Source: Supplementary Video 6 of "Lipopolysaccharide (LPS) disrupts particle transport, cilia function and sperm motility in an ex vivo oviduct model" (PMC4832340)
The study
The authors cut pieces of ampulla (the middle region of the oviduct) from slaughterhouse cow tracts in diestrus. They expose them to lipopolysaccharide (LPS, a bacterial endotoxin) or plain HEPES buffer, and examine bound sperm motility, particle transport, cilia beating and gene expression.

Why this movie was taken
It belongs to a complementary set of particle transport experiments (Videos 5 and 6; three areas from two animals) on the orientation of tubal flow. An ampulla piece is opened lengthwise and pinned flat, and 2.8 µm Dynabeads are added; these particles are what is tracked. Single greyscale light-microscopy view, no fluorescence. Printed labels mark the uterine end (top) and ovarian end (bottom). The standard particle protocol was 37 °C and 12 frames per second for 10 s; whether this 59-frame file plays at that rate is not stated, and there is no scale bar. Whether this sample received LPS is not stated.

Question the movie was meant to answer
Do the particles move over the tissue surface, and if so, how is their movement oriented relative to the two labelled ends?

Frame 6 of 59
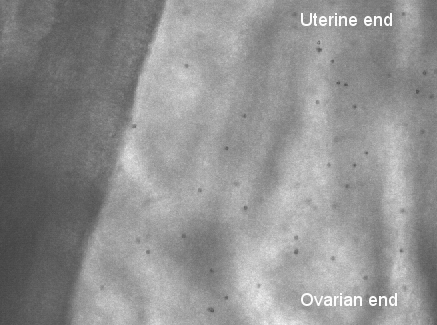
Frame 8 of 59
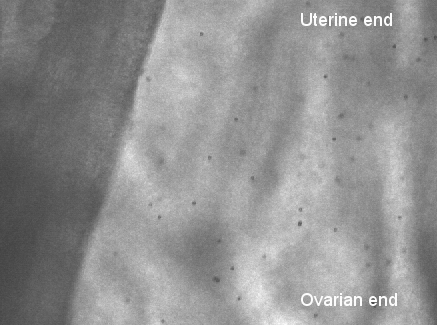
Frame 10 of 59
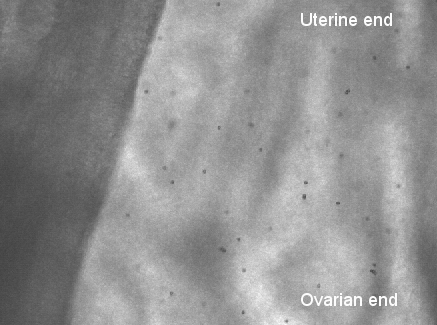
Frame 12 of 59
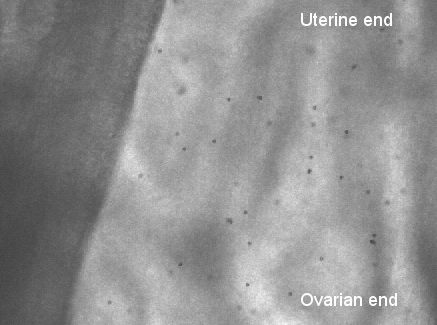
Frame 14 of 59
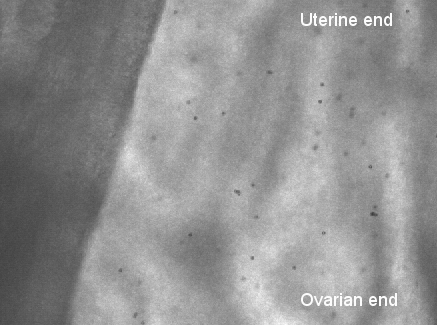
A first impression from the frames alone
A graded fluid pulse near 2.5 frames per cycle rides on the steady stream. The earlier tracking notes show central steps shortening together about every 2.5 frames up to frame 49. The far flank follows more weakly and the margin barely. A modulation of about 10% on a step of just under three bead diameters is a back-and-forth of only about 0.15 bead diameter, roughly 0.4 µm by bead size. If the file runs at 12 frames per second, the apparent rate is about 4.7 Hz, and arithmetic also allows aliases near 7.3, 16.7 and 19.3 Hz. An aliased ciliary beat shaking the fluid is therefore possible, as is a bath or instrument vibration. Tissue shaking of 0.4 µm could escape the eye, so calling the folds still does not fully exclude it. The unequal lane response does argue against pure frame-timing error and uniform stage shake.

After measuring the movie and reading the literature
Bead stream rocks; likely bath motion, not cilia
Beads gliding over cow oviduct tissue also rock back and forth together about every 2.5 frames while the tissue stays still; the cause is untested, but the pattern fits a moving bath better than beating cilia.

What causes this pulse was not tested: there is no dead-tissue or cilia-arrest control, bead height is unknown, and the frame rate of the file is not stated. What follows separates what is seen from what is inferred.

Seen. Beads over this piece of ampulla stream toward the uterine end at about 14 px per frame. On top of that they rock together every 2.54 frames, with a step amplitude of about 1.2 px, above shuffled controls. Cross-correlating images without tracking returns the same waveform. Measured independently, 12 of 12 regions rock, all within 30 degrees of one phase. The size needs correcting: 4-15% of a step by lane, largest over the central folds, and about half that at the left margin rather than 'barely'.

The reader rejected two trivial causes and the measurements agree. The folds move about 0.01 px or less at this frequency, while an injected 0.2 px shake was recovered. Irregular frame times would change all lanes by the same fraction along their own direction; instead fractions differ more than threefold and direction departs from the stream.

Inferred. Cilia are arithmetically attractive: at 12 frames per second the pulse could alias 16.7 or 19.3 Hz, near the reported beat and near my Video 7 spectrum. The pattern speaks against it. Phase is common across the field, and the pulse is weak where the stream is fast: the two weakest of 11 lanes are among the three fastest. In Video 5, where the pulse repeats in 16 of 16 regions before a disturbance, it falls steeply toward in-focus epithelium. Published work finds beads fastest next to cilia and oscillatory ciliary flow significant only very near them. Liquid rocking above a still wall would give this pattern.

Evidence against my reading: a reference-free speed test was null in this movie (12 regions, few at the fast margin), some single lanes show the opposite trend, and Video 5 rocked before its visible disturbance, with no significant ring-down after it. Videos 3 and 4 lack the pulse in 0 of 12 regions detected, at a sensitivity that would have caught half of it.

The paper reports only mean speed and direction. I put bath motion at about 65% and ciliary pulsing at about 20%. Fast, timestamped recording with cilia arrested would settle it. The uterus-ward mean flow stands; single-step speeds from Videos 5 and 6 carry this extra motion.

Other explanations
Aliased ciliary beat moving the fluid, about 20%. For: at 12 fps 0.394 aliases to 4.7, 7.3, 16.7 or 19.3 Hz; the paper's control means are 17.5-20.1 Hz, and Video 7 pixels centre at 16.7 Hz, quartiles 15.3-19.3, assuming 100 fps. Videos 3 and 4 lacking the pulse does not exclude it, since their beat could be incoherent. Against: beat frequencies vary between cells, so one phase over 12 of 12 regions is unexpected; a model of bead motion finds the oscillatory part significant only very close to cilia. No tissue flicker at 0.38-0.425, but that measure had no positive control. A bead-smear test to choose the alias was inconclusive.
Frame-timing error, below 3%: it predicts equal fractional change and no change of direction. Fractions range 4-15% here and 1.5-20% in Video 5; direction differs from the local stream by up to about 20 degrees in well-measured regions.
Uniform stage or camera shake, below 2%: folds still.
Tracking noise or linking bias, below 1%.
Other, such as tissue motion outside the field driving fluid, about 9%: untested.

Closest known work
Nearest: PMC5510810 (opened), a model of bead motion above beating cilia in which an oscillatory component exists but matters only very close to the ciliated edge. Same: oscillation added to a steady stream. Differs: here it is field-wide in one phase and not strongest where the stream is fastest.
PMC5510807 (opened): beads over nasal cilia, fastest nearest the cilia; no field-wide pulse in the passages read.
PMC6659645 (opened): similar set-up and camera, 20x water-immersion objective, buffer pipetted three times then left 1 min; mean speed only in the passages read.
PMC4832340 (source, opened): mean speed only.
Searches for a slosh or vibration artefact in bead tracking gave nothing direct. Left as new: only the description of this pulse in two of these files, a caution for single-step speeds.

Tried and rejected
Bead elongation against velocity phase, to pick the true alias: slope -0.105, p = 0.015 here, nothing in Video 5 (p = 0.62); inconclusive. Cilia flicker at the pulse frequency: none found, no positive control. Reference-free speed test: supports in Video 5, null here with 12 regions. First linking of Video 5 failed during the disturbance and was redone without frames 39-46. Bead sharpness as height: mixed signs. Slow trends in frame effects are confounded with spatial acceleration and were not interpreted. A small phase gradient of about 15-40 degrees over the frame height could be camera readout or real propagation; not resolved.

